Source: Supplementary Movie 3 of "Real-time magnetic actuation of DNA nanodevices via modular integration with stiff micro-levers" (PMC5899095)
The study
The authors build nanoscale devices from folded DNA (DNA origami), link them to stiff, micron-long DNA lever arms carrying magnetic beads, and test what external magnetic fields do to them. There are no cells; everything is purified DNA, beads and buffer in a flow channel on a coated glass coverslip.

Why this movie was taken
It belongs to the tests of the lever arm alone. Each lever is a row of DNA nano-bricks, designed to be fixed to the coverslip at one end by biotin-streptavidin; a superparamagnetic bead (about 1 µm) can bind the other end. Several constructs are in view: two levers labelled with a bead and one without. An in-plane field of 40 Oe is rotated at 0.5 Hz. Imaging is TIRF fluorescence, one panel, shown in green; the levers carry a fluorophore (Alexa 488 in the companion lever movies; not restated for this one). The text does not say which spot is which construct. Scale bar 2 µm; no clock is printed and the frame interval is not given.

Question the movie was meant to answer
How do levers with and without a magnetic bead behave while the field rotates?

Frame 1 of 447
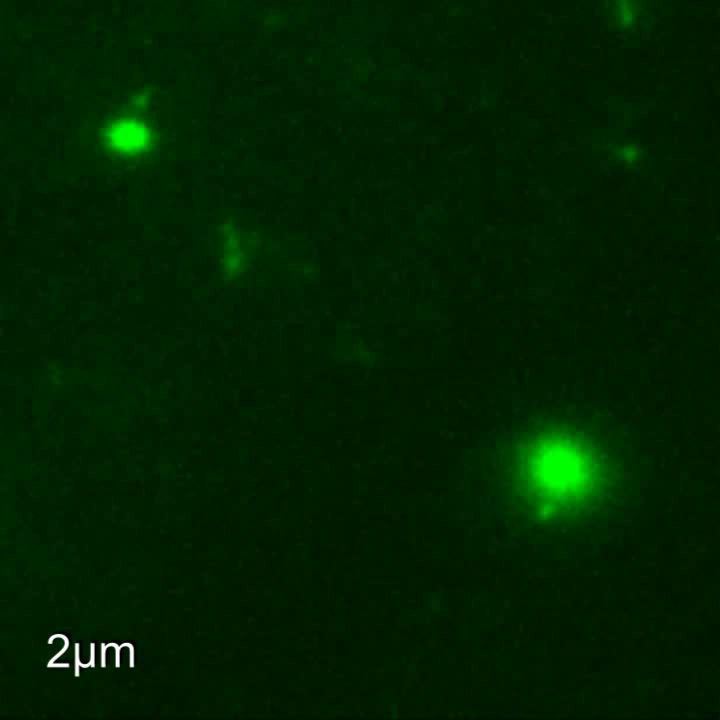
The system is a set of DNA machines without cells: each lever is a stiff row of folded-DNA nano-bricks, designed to be held to the coverslip at one end by biotin-streptavidin, with its other end able to carry a superparamagnetic bead. A bead magnetises in the applied field, and because its magnetic response is not perfectly isotropic, the turning field can exert a torque on it; a firmly coupled lever should then sweep around its anchor once every 2 s at 0.5 Hz. A lever without a bead has almost no magnetic moment, so only thermal motion, limited by its tether, should move it. The bare lever is therefore the built-in control.

In this frame, two intense, rounded bodies are probably the beads, lit by labelled DNA on their surfaces or by their own emission or scattering. Each has a small, fainter spot beside it, possibly the part of its lever nearest the glass, where TIRF excitation is strongest. The wide halo around the larger body may mean that it sits higher or out of focus. A dim, elongated structure nearer the smaller body is a good candidate for the bead-free lever; other faint specks may be fragments or further constructs. One frame cannot show rotation, anchoring or field direction.

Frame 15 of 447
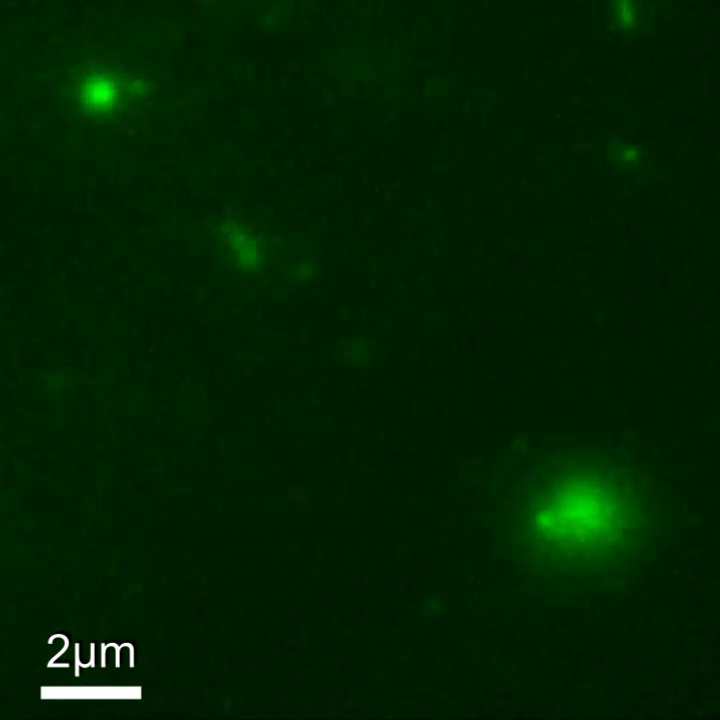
Both bead-carrying levers are now turning together, as expected if one rotating field torques each bead and each bead drags its DNA arm around a surface anchor. Both beads sweep about 60° clockwise in three similar steps, each moving roughly 1 µm, while the faint spot beside each shifts only about 0.2-0.3 µm. This strengthens the reading that those spots mark lever material near the anchors. The beads stay on opposite sides of their pivots but keep pace, which favours a shared torque over diffusion or flow. If locked to 0.5 Hz, this arc takes about a third of a second. The pauses between steps are in the playback, because each camera image is repeated for about three movie frames, so the levers need not have stopped.

The larger bead dims and spreads as it turns, probably because its height changes in the evanescent light.

The likely bead-free lever wobbles, then tilts the opposite way, its upper end nearly fixed: thermal swinging about a tether is the simplest explanation, with no sign of field following.

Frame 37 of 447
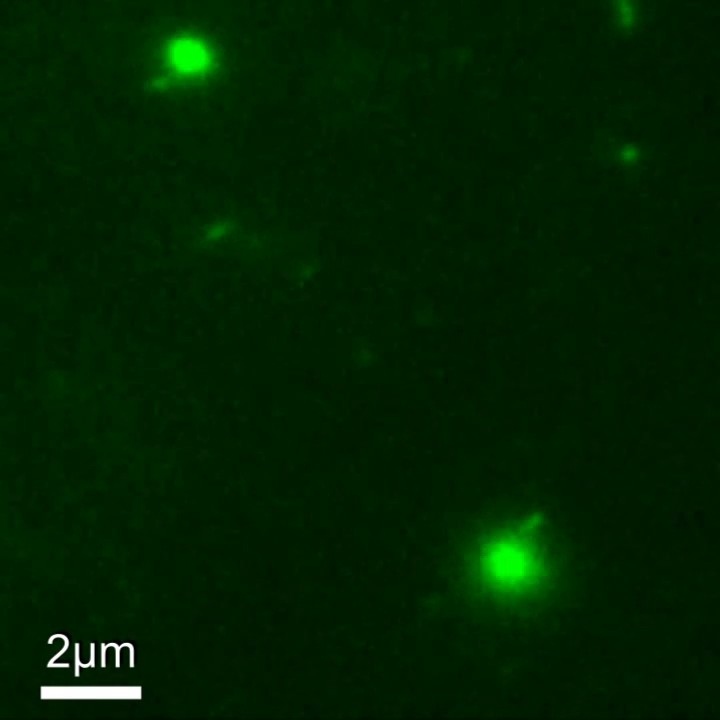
The turning field keeps driving both bead-carrying levers as one set of coupled rotors: each sweeps a further 140° or so clockwise, about 0.8 s of rotation if locked to 0.5 Hz. The larger bead swings beneath its pivot, baring a short, straight piece of its lever whose outer tip shifts only about 0.15 µm. That supports a fixed anchor and an arm stiff enough to transmit torque. Their advance is somewhat uneven but never reverses, so the drive dominates diffusion.

The smaller bead dims, then flares, while the larger fades and later sharpens. Because these changes are out of step, they probably reflect each bead rising and dipping near the glass rather than lamp flicker.

The likely bead-free lever shrinks to a dim spot, then reappears tilted the other way, with its upper end near its old place. Its free end probably left the evanescent layer. One swing in the field's sense could be thermal and does not show following.

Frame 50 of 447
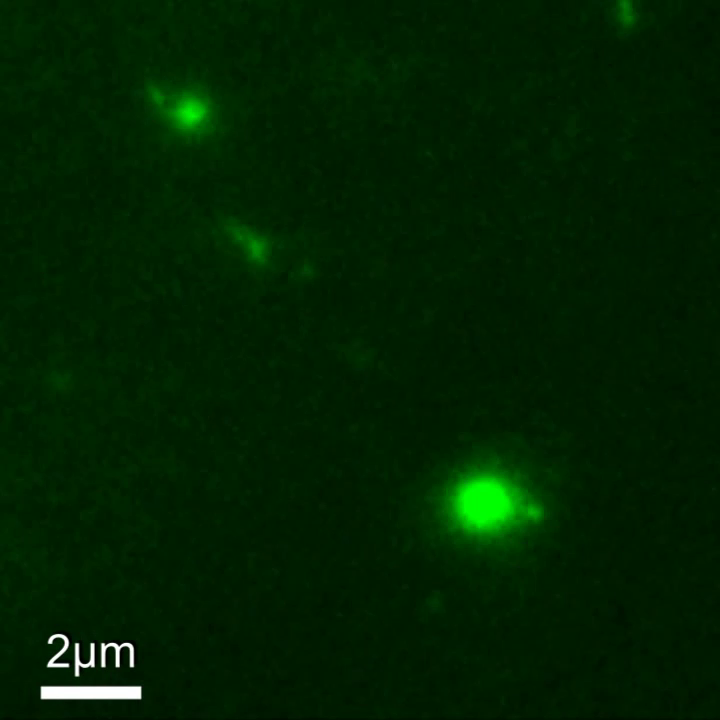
The rotating field carries both bead-bearing levers about 70-75° further clockwise, roughly 0.4 s if they are locked to 0.5 Hz, while the bead-free lever swings back the other way. Each bead travels a little over 1 µm around a tip that shifts less than 0.2 µm. The exposed stub of the larger bead's lever turns with its bead, consistent with an arm stiff enough to transmit torque.

Whenever the beads appear to pause, the bare lever freezes too, because the same image is being repeated; the rotation itself shows no real stop.

The bare lever shortens to a dim spot, then reappears pointing down the opposite side of its nearly fixed upper end. Its net swing of about 110° runs against the beads by the shorter path, undoing its earlier turn. That favours tethered thermal motion, probably with the free end lifting out of the evanescent layer.

An isolated spot goes dark abruptly. It had already vanished for a single image and come back soon after the start, so blinking or a brief lift from the glass is likelier than permanent loss.

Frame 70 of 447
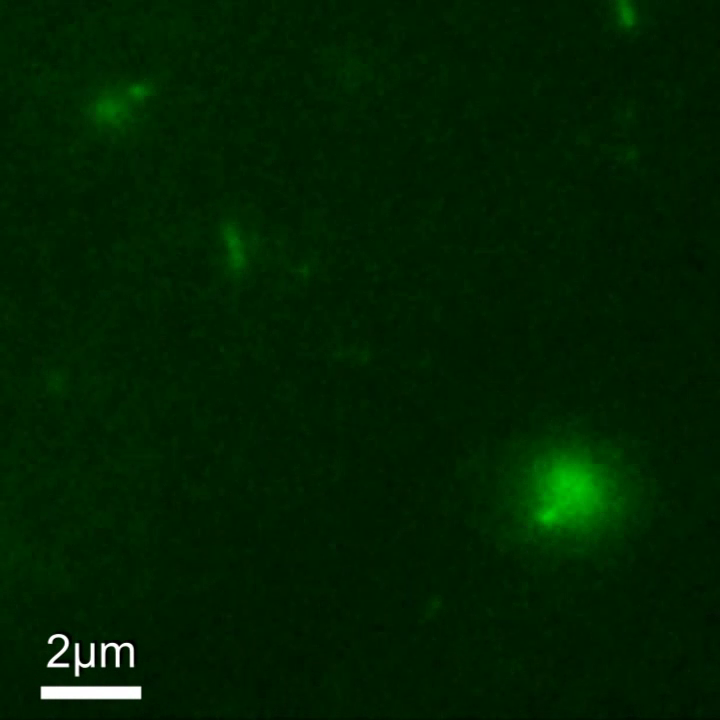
The rotating field carries both bead-bearing levers another 120° or so clockwise, about 0.7 s if locked to 0.5 Hz, bringing the running total slightly past one full turn. Their angles advance together without reversing, so magnetic torque continues to outweigh drag and thermal motion.

Each bead moves about 1.5-1.7 µm, while its outer lever tip shifts about 0.3-0.4 µm in the same direction. The true pivot may therefore lie slightly beyond the visible tip, or the biotin-streptavidin attachment may have some slack.

The larger bead fades and spreads first, then partly recovers; the smaller nearly vanishes later and begins to return. The larger now fades to the upper left and above its pivot, whereas in the first turn it faded to the lower right, so orbit angle alone does not set its height; thermal motion or a flexible joint probably contributes.

The likely bead-free lever swings clockwise, returns, then swings again, netting only about 30° around its upper end. Moving back and forth under a steadily turning field fits tethered thermal motion.

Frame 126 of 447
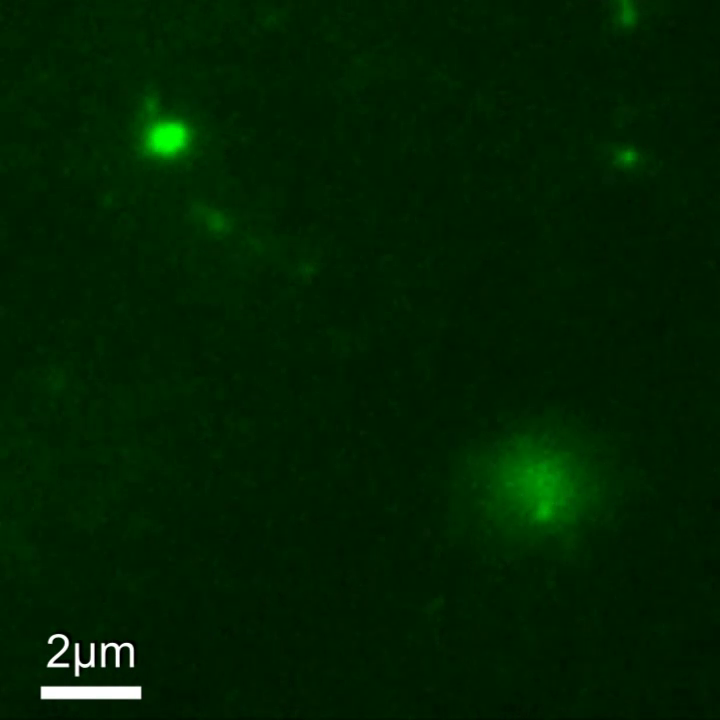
The rotating field stays in control of both bead-bearing levers, driving them roughly 280-315° further clockwise, about 1.6-1.75 s if locked to 0.5 Hz, so each nears two full turns. The beads remain on opposite sides of their pivots and never visibly reverse. The smaller bead's lever tip traces its own small circle on the same side as the bead, which supports a pivot slightly beyond the visible tip or some slack in the attachment.

The smaller bead recovers and flares above its pivot, as in the first turn, but the larger is now faint beneath its pivot, where it earlier sharpened. A tilted orbit could help explain the smaller bead; the larger's height probably fluctuates.

The likely bead-free lever shrinks to a spot, probably because it tips upward, and returns to nearly its old orientation while the beads turn about half a revolution. It then swings some 120° clockwise, briefly matching their pace. Thermal motion can produce that by chance, so this short agreement does not establish following.

The isolated spot that went dark earlier flickers back to full brightness in the same place, so it had blinked rather than bleached or detached.

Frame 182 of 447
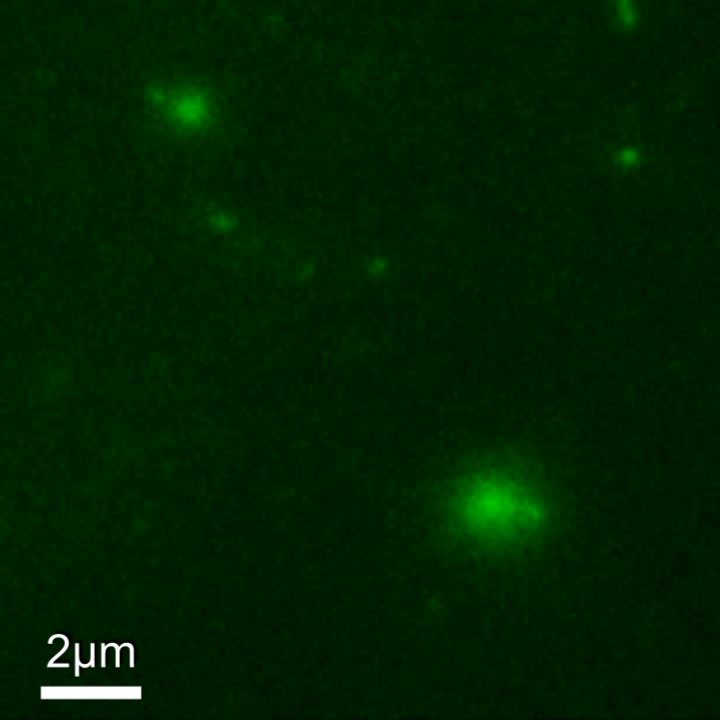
The rotating field keeps both bead-bearing levers turning as coupled rotors, adding about 270-320° clockwise without a visible reversal. If locked to 0.5 Hz, that takes roughly 1.5-1.8 s and brings each to about two and three-quarter turns. The beads pass through opposite headings together, and the larger bead's exposed lever stub swings round with it, so the arm still transmits torque to a holding anchor.

The larger bead is brightest to the right of its pivot, fades beneath and to the left, then partly recovers. The smaller fades, flares above its pivot and dims again on a different schedule, again favouring separate height changes over lamp flicker.

The likely bead-free lever rocks back and forth through only a few tens of degrees, ending near its starting orientation. This weakens the earlier brief match: without a bead, tethered thermal motion suffices.

A small isolated spot appears near it and stays put, probably labelled DNA landing on the glass or dye recovering from a dark state.

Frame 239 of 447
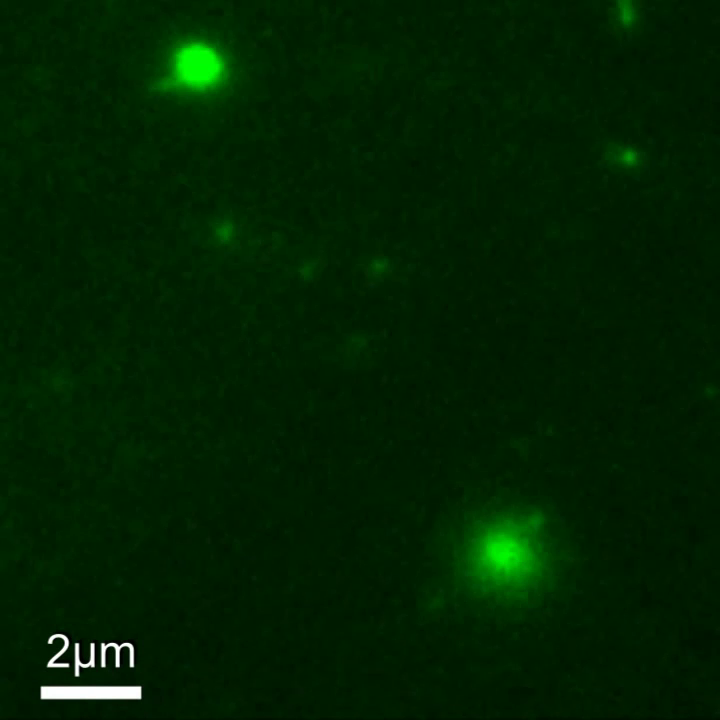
The rotating field still drives both bead-bearing levers, each adding roughly 300° clockwise. If locked to 0.5 Hz, that is about 1.7 s and brings each past three and a half turns. The beads keep opposite headings, and each exposed piece of lever turns with its bead, so the anchors and arms still hold under repeated load. The pace is uneven, but no bead visibly reverses.

The smaller bead dims beneath and to the left of its pivot, then flares above it, supporting an orbit that repeatedly brings it closer to the glass on that side. The larger bead spreads above its pivot, becomes brighter and more compact to the right, dips, then brightens again beneath, where it faded last time. Its height is therefore not set by angle alone, probably because of thermal motion or a flexible joint.

The likely bead-free lever is reduced to a short spot for almost the whole interval while the beads pass through nearly a full circle. Its free end has probably tipped up out of the evanescent layer, leaving mainly the anchored end lit. The spot hardly moves, so the pivot holds without any field-driven circling.

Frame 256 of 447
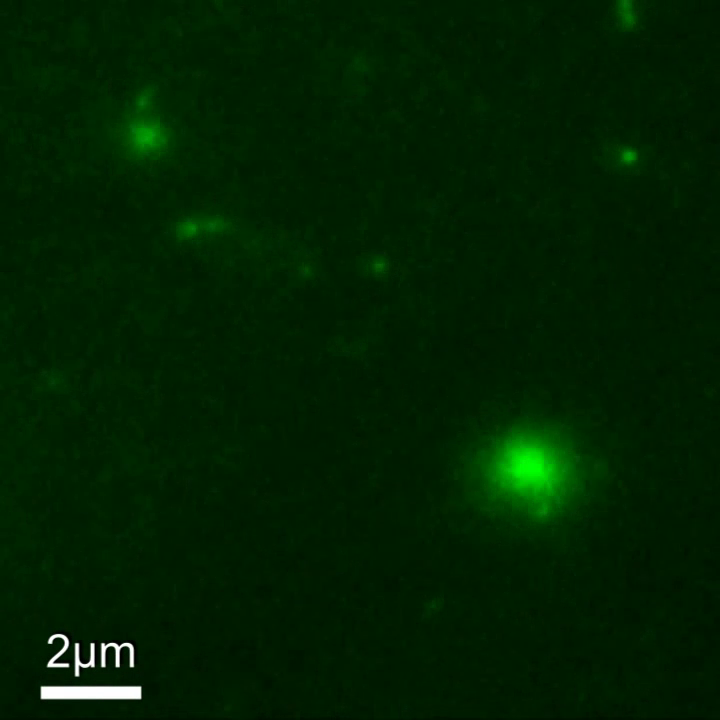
The rotating field pulls both bead-bearing levers about 125° further clockwise, roughly 0.7 s if locked to 0.5 Hz, bringing each close to four turns. Both advance in step without reversing, on opposite sides of their pivots, and each exposed lever piece turns with its bead. Each bead moves about 1.8 µm, its outer tip only 0.2-0.4 µm, so anchors and arms still hold.

The smaller bead dims sharply as it descends past its pivot, repeating its earlier cycle. The larger spreads to the left of its pivot, then brightens above it, where it spread last time; this further supports a height that is not fixed by angle.

The likely bead-free lever grows from a spot into a rod about 1 µm long, probably by tipping toward the glass, then swings about 20-30° counterclockwise, against the beads. Tethered thermal motion still fits best. A faint streak runs from its pivot to a stationary speck but does not swing with the rod. It is therefore not part of the free arm; it may be other DNA, or a stretch of this construct, stuck to the glass.

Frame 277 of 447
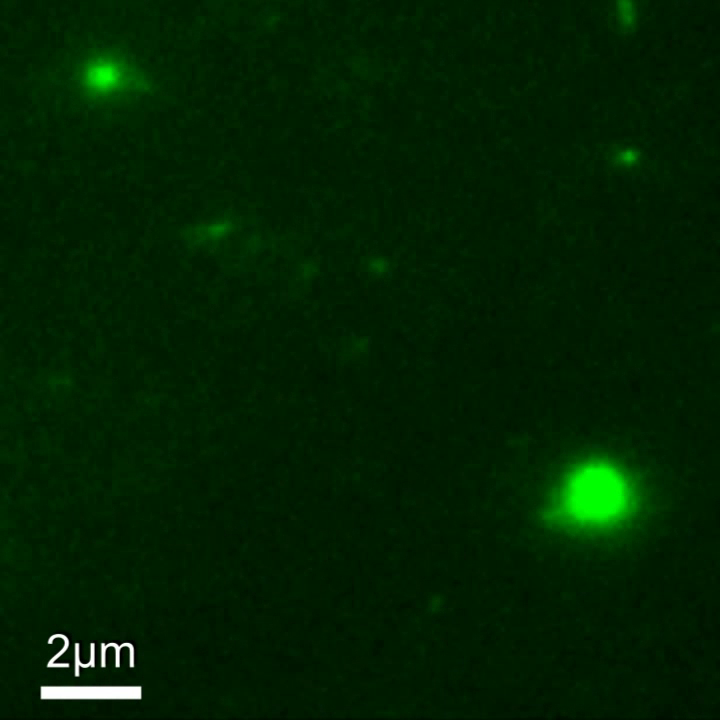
The rotating field carries both bead-bearing levers another quarter turn or so clockwise (about 80-100°), roughly 0.5 s if locked to 0.5 Hz, taking each to slightly past four turns. Late in the interval both take an unusually small step together. This shared unevenness points to the field or the image timing rather than to separate surface snags. Each bead moves about 1.5 µm while its outer tip shifts only about 0.2-0.3 µm, so the lever attachments still hold.

The larger bead changes from diffuse to compact and bright as it passes to the right of its pivot, and the smaller flares later, once to the left of its pivot. Both have brightened in these sectors before, so angle still seems to influence bead height, despite the larger bead's variability.

The likely bead-free lever shortens to a spot, reappears as a rod pointing down and left of its pivot, then dims. The faint streak on the other side stays put throughout, so the rod tips and swings about the end where the two meet. Fluctuation without rotation fits thermal motion.

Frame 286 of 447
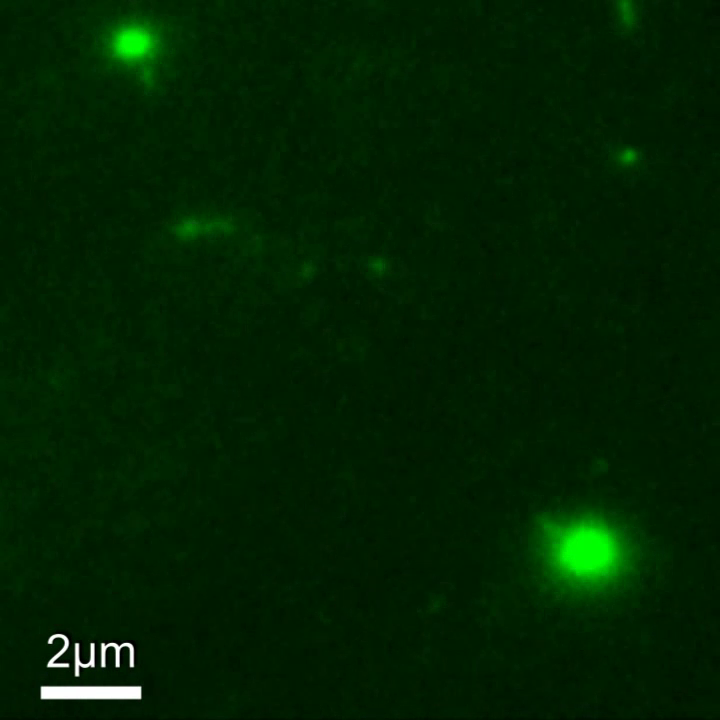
The rotating field drives both bead-bearing levers about 55-60° further clockwise, roughly 0.3 s if locked to 0.5 Hz, bringing each to just over four and a quarter turns. Both advance in the same unequal steps, a large one and then a small one, again pointing to a shared cause in the field or image timing. The beads move about 1.15 and 0.9 µm, while their outer tips shift only about 0.1 µm. The larger bead's exposed stub swings with it, so this stiff arm is still transmitting torque around a holding anchor.

The smaller bead flares as it climbs above its pivot, repeating its earlier cycle and supporting closer approach to the glass there.

The likely bead-free lever tips slightly counterclockwise, then swings back clockwise, lengthening to about 1 µm or a little more. Midway, its far end looks forked while the other stays put. The free end was probably caught in two positions within one exposure, which supports a pivot at the opposite end. This small rocking still fits tethered thermal motion.

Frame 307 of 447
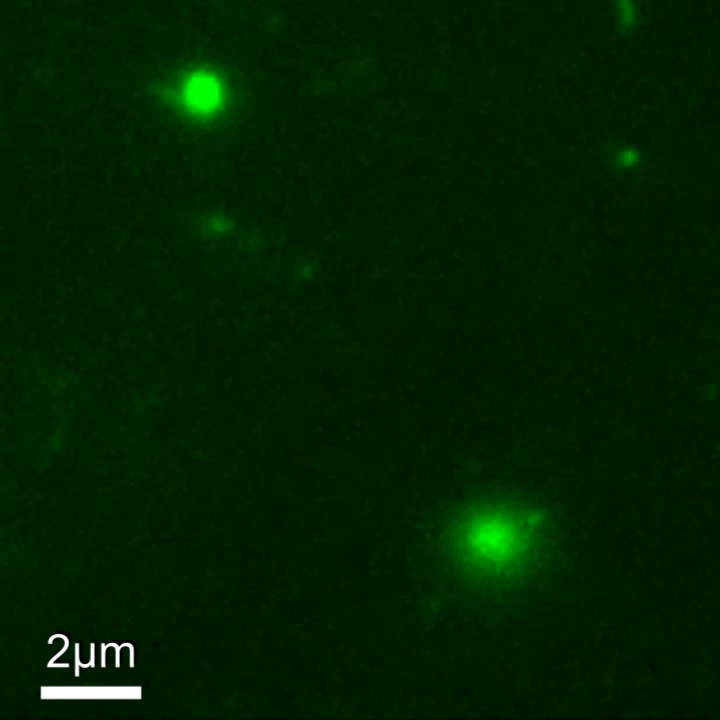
The rotating field carries both bead-bearing levers about 115-120° further clockwise, roughly 0.65 s if locked to 0.5 Hz, taking each past four and a half turns. Both step on together without reversing. Each bead travels 1.7-1.9 µm while its outer tip shifts only 0.1-0.3 µm, and the larger bead's stub swings with it, so anchors and arms still hold.

The larger bead spreads, sharpens beneath its pivot, fades markedly, then partly recovers. These changes are too fast to follow angle alone, so thermal height fluctuations probably add to any orbit tilt. The smaller flares above its pivot as before.

The likely bead-free lever swings its far end clockwise, then back, about a nearly fixed inner end, and dims to a spot: tethered thermal motion. The faint streak toward the stationary speck persists unmoved throughout, so only the arm beyond that inner end is free; the streak may be a stuck part of the same construct or separate DNA.

Two isolated specks vanish, perhaps by bleaching, blinking or detaching.

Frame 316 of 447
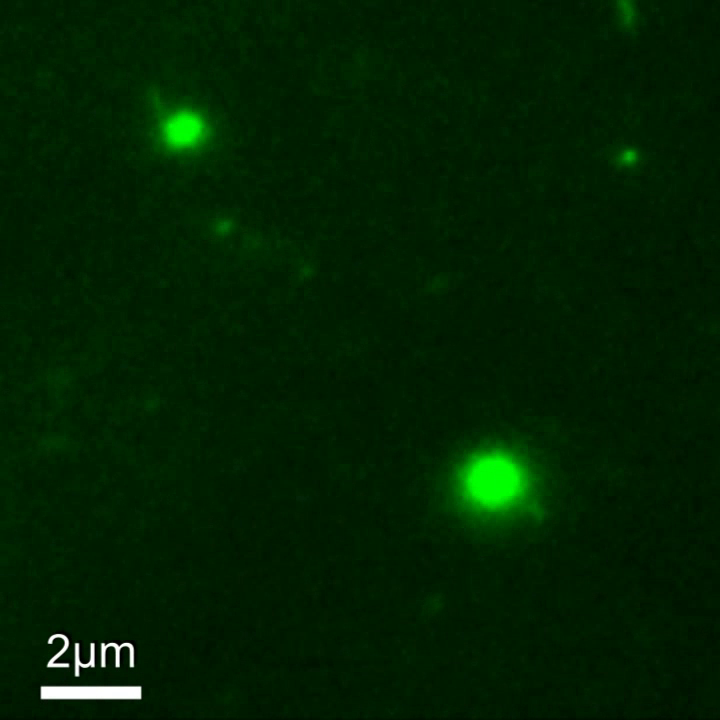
The rotating field drives both bead-bearing levers about 45-60° further clockwise, roughly 0.3 s if locked to 0.5 Hz, taking each to about four and four-fifths turns. They advance together on opposite sides of their pivots. The beads travel about 1.15 and 0.8 µm, while their outer tips shift less than 0.2 µm. Each exposed lever stub turns with its bead, so both arms remain coupled to holding anchors.

The larger bead goes from diffuse to compact and very bright as it climbs to the upper left of its pivot, probably because it sinks toward the glass. It brightened more weakly near there on the previous turn, so angle may influence its height, with thermal variation on top. The smaller bead stays bright as it starts down past its pivot, where it had clearly faded on the previous turn.

The likely bead-free lever stays a short, dim spot at its pivot, beside the faint stationary streak. Its near stillness while both beads sweep is what the control predicts when no bead supplies torque.

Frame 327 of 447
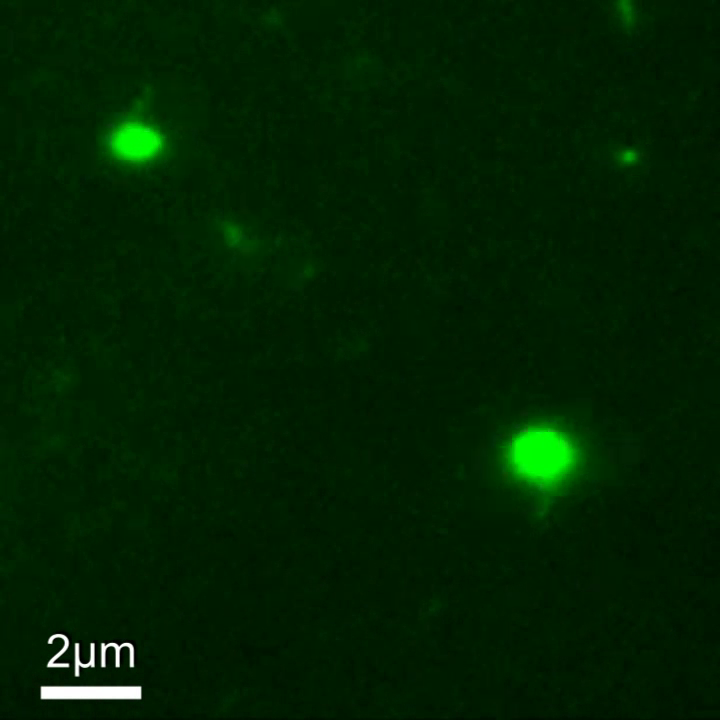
The rotating field swings both bead-bearing levers about 55° further clockwise, roughly 0.3 s if locked to 0.5 Hz, taking each to just short of five turns. Each bead travels about 1 µm while the outermost end of its lever moves less than 0.1 µm, so the arms still turn about holding anchors. Both beads become stretched along their direction of travel, perhaps partly because they move during each exposure, though an oblong label could look the same.

The larger bead stays bright and its halo tightens above its pivot. The smaller remains bright beneath its pivot, where it has often faded, so its height is not fixed by angle either.

The likely bead-free lever stays a spot, then lengthens into a short rod on the lower right of its pivot, roughly toward the stationary speck. It was last seen as a rod on the other side, so it probably tipped up through near-vertical and fell the opposite way. It makes no comparable sweep with the beads, consistent with tethered thermal motion.

